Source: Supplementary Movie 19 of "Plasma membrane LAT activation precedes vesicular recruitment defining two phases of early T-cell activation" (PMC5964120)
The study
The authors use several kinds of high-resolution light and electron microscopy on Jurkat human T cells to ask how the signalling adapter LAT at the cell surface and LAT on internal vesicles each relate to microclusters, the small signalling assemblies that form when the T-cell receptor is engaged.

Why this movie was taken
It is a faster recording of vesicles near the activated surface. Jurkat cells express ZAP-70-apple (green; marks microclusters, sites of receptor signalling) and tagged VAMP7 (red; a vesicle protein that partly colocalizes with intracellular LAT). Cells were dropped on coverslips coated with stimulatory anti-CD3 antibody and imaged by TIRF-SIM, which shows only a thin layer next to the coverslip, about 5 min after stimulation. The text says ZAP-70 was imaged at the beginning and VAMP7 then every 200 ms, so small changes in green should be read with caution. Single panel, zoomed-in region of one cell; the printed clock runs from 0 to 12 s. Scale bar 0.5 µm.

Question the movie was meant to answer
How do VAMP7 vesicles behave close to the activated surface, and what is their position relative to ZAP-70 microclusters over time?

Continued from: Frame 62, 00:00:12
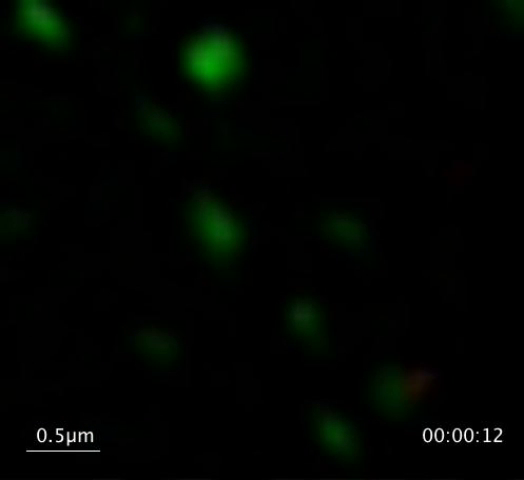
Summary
T-cell receptor signalling organises kinases such as ZAP-70 into microclusters at the contact. VAMP7, a SNARE involved in vesicle fusion, marks vesicles that may carry LAT to this surface. Over 12 s, VAMP7 vesicles moved in short runs, pauses and reversals among about ten ZAP-70 assemblies, which serve as a map from the start of imaging.

By about 1 s, one vesicle had skirted a weak microcluster, and a bright one appeared beyond the central cluster; a link between them would need about 3.4 µm/s, so they may be different vesicles. At about 2 s, another wandered along the central cluster's flank. From 3 to about 4 s, a bright vesicle covered most of a weak microcluster in six consecutive samples, shifting by 0.1–0.2 µm, then left. Vesicles also lingered for about a second or more away from ZAP-70 (about 4–9 s). From about 10.6 s, a dim vesicle stayed at another weak cluster's edge, apart from brief excursions, and was there at 12 s. Steps of 1–2 µm/s fit microtubule motors (purified dynein complexes have a median near 1.5 µm/s, PMC10662051), and pauses fit loose tethering or cortical confinement, but neither cause was imaged. Vesicle identities across gaps remain uncertain.

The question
The movie answers the question partly. It shows clearly that VAMP7 vesicles near the activated surface are mobile and that their position relative to microclusters keeps changing. They lie apart from ZAP-70 at 0 s, border the central cluster at 2 s, cover a weak cluster at 3 s, lie between clusters at 7 s and overlap one edge at 12 s. Contacts lasted from one 200 ms sample to about a second, and nearly 2 s with interruptions at the end; no stable docking or clear fusion was seen. No preference for microclusters is evident here: about 5% of the VAMP7-positive area overlaps the ZAP-70 map, the same as when the map is randomly displaced. With few vesicles in one small region, a modest preference could be missed. There is no unstimulated control, ZAP-70 was not followed throughout, and LAT was not imaged, so delivery is untested.

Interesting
First, vesicles slipped off a microcluster's centre or edge and came back within tenths of a second (3–4 s and 11–12 s). A slack tether or opposing motors could do this; chance return or identity swaps could too. My confidence is moderate for the motion and low for the cause. Faster imaging with sparse photoconverted VAMP7, with and without nocodazole or dynein inhibition, would test it.

Second, vesicles paused near the membrane away from detectable ZAP-70 (about 4–9 s). Cortical actin or sites unrelated to receptor signalling may hold them. I am fairly confident of the pauses, less so of the mechanism. Simultaneous actin imaging, latrunculin and dwell times compared with randomised positions in many cells would help.

Third, VAMP7 bodies elongated, formed lobes or were joined by bridges (2–4 s and near 6 s). Motors may pull vesicles out of shape: in vitro, vesicles carrying dynein and kinesin often elongate before reversing (PMC10662051). Adjacent vesicles or motion blur could mimic this, and no division was established. My confidence is low. Single-exposure imaging, a second membrane marker and correlative electron microscopy would distinguish these.

